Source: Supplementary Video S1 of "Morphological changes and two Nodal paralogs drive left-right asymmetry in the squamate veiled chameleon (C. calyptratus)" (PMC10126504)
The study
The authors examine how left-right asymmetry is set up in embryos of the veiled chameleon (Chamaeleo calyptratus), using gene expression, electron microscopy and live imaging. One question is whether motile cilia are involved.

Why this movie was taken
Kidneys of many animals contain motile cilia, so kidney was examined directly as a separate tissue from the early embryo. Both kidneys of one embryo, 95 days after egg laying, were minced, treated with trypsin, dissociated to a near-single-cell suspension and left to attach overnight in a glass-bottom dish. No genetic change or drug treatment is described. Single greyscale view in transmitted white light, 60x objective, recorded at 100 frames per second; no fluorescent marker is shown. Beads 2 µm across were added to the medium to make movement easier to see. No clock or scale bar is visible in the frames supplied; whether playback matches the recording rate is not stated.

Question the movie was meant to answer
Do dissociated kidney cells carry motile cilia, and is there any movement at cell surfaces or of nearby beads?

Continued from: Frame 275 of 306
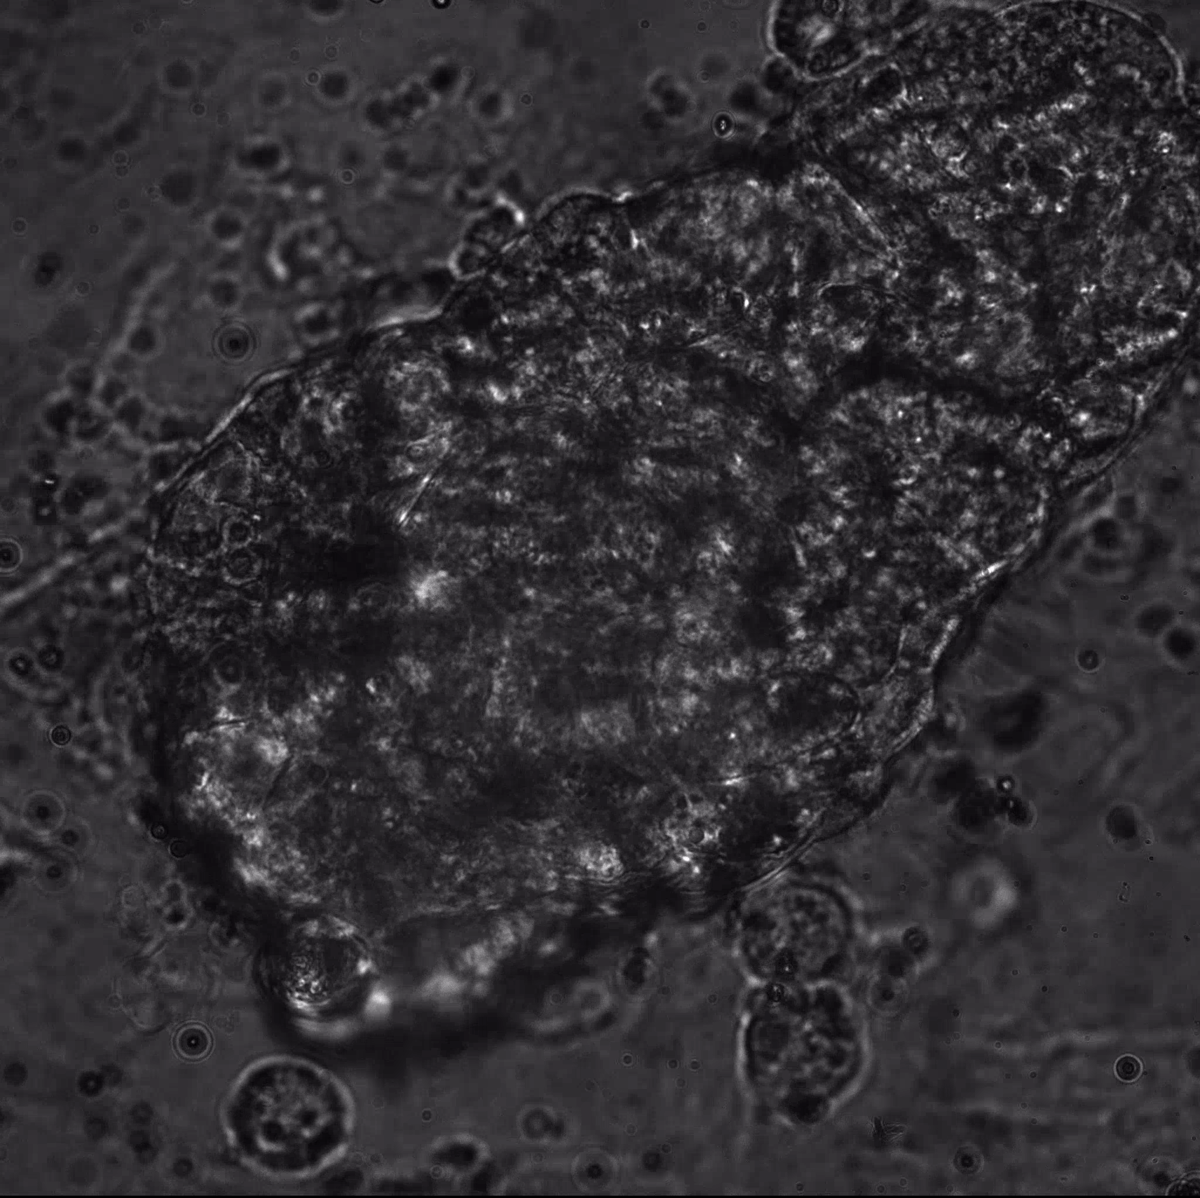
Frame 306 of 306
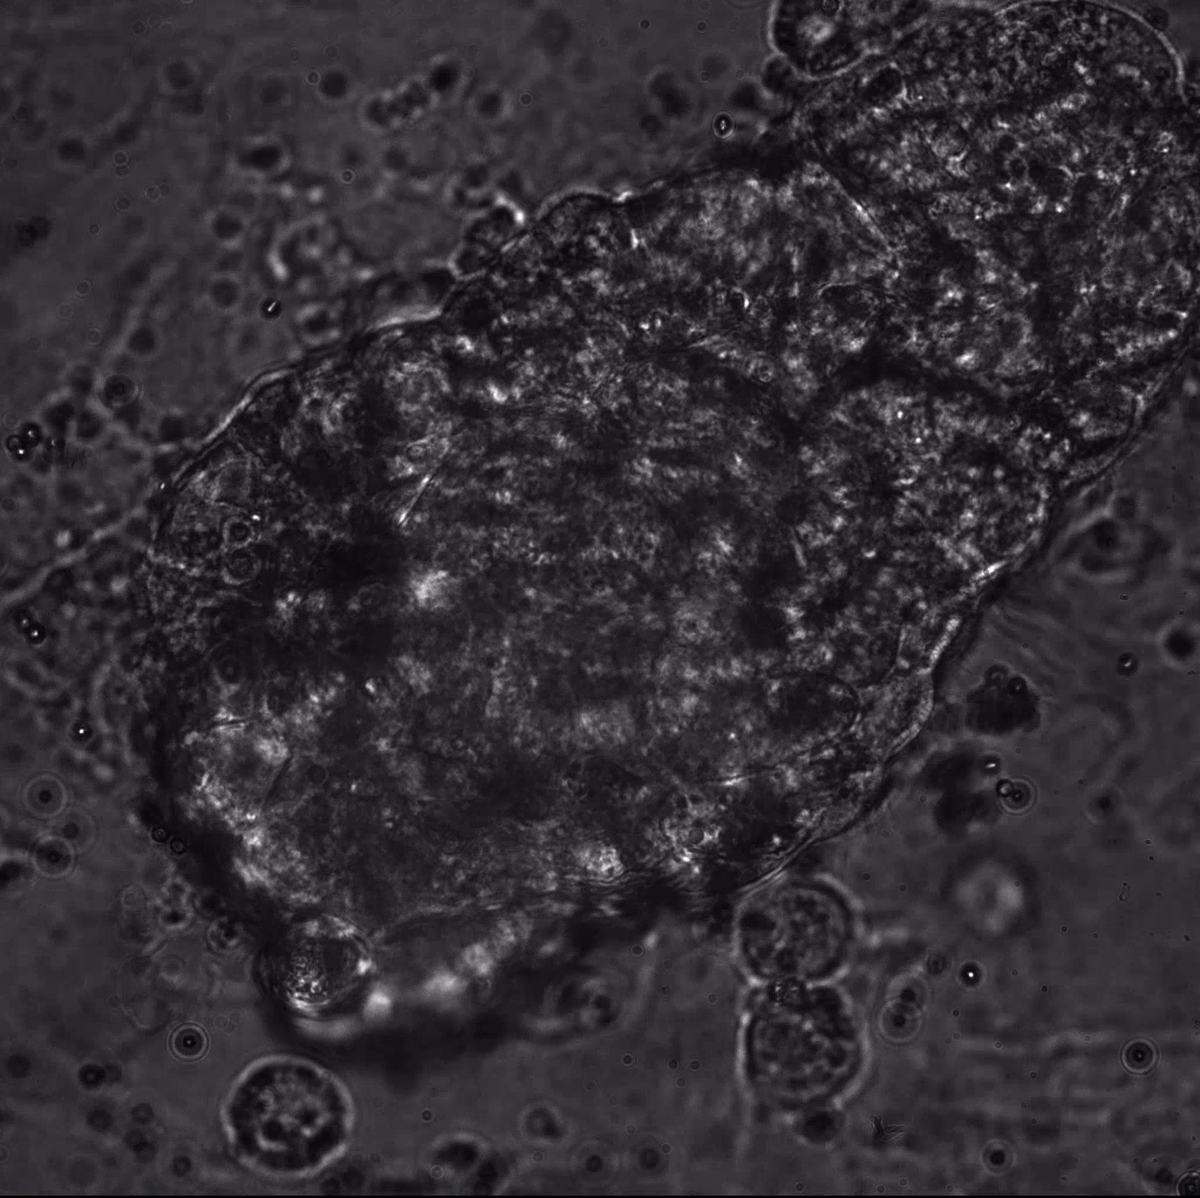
The cilia are still pumping at the end of the recording. The tuft fades and splays again from its fixed base, ending as clearly separate shafts, and the flow's outward limb is now visible. A bead just beyond the shaft tips moves about one to two diameters away from the tuft in three exposures, while another near the paired cells glides steadily outward by about three diameters over the fifteen or so in this interval. Distant beads shift by about a diameter or less. Fluid drawn in therefore seems to leave by a separate path.

The upper clump is pulled one to two diameters toward the flank within two or three exposures, then recoils more slowly and rolls in place, as a tethered load would. Off the opposite flank, the clump smears, refocuses and swings about two diameters, still captive, as if cilia on that side keep pushing it.

This fragment thus very probably bears motile cilia on the tuft's flank and probably also on the opposite one. The rounded cells remain still without visible cilia, though non-motile primary cilia could go unseen.

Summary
A dissociated kidney fragment drives local flow with what are very probably motile cilia. Dynein normally slides axonemal microtubules to bend cilia; here, shafts rooted on one flank splay, arch and fold repeatedly. This continues throughout, so motility survived trypsin and overnight culture. The 306 frames show each exposure twice, leaving 153 distinct ones: about 1.5 s if they were consecutive at 100 per second, longer if some were dropped. The tuft's posture is unrelated from one exposure to the next, so the beat is too fast for this sampling and no frequency can be read.

Beads near the tuft move up to two or three diameters per exposure, often a few hundred µm/s if exposures were consecutive, while beads below the fragment drift about a tenth of a diameter. Some approach, turn along the flank or leave outward (frames 75-91, 185-201, 221-243, 275-306), so the flow probably recirculates. Adjacent clumps rock throughout without escaping, as if tethered. Off the opposite flank, another clump jerks and recoils from the first frames on, and thin curved lines flash at the border, so a second ciliated patch is probable. Fragment and rounded cells stay in place.

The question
Yes for the tissue fragment, with surface movement and local bead transport both visible. The movie answers partly for dissociated cells: the cilia sit on a multicellular piece, and the rounded single cells show none. The tuft's changing posture from a fixed base appears by frames 1-21, continues in every interval and shows curved shafts at 159-163. Fast bead movement near the tuft, beside slow distant drift, argues against Brownian motion or chamber drift alone. Identification as cilia rests on form and movement, without a marker or inhibitor. Small primary cilia could be missed, and nothing here tests cilia in the early embryo.

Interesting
1. The cilia face outward from the fragment, although they normally face a lumen. The tubule may have torn or everted, or another ciliated epithelium may have been carried along. Confidence is moderate for exposed apical surface, low for its identity. Acetylated tubulin, apical and nephron-segment markers, with electron microscopy, would test this. In amphibians, multiciliated cells sit in the neck segment and help move filtrate where filtration pressure is low [PMC8964404]; whether this fragment comes from such a segment is unknown.

2. Clumps beside the tuft rock and recoil but stay captive. Mucus, matrix or DNA from lysed cells may tether them, or cilia may hold them directly. Confidence is moderate for tethering, low for its material. Mucin stain, DNase or mucolytic treatment, and tracking clumps alongside the beat would separate these.

3. The flank opposite the tuft probably bears cilia too. Thin curved lines appear against its border for single exposures (for example frames 9, 71, 139, 177) and change tilt over 227-231, while the clump facing them streaks and recoils. Confidence is moderate, since the lines are faint and partly out of focus. Refocusing there at a higher frame rate, and local ablation of the known tuft, would test it and could also give the beat frequency.

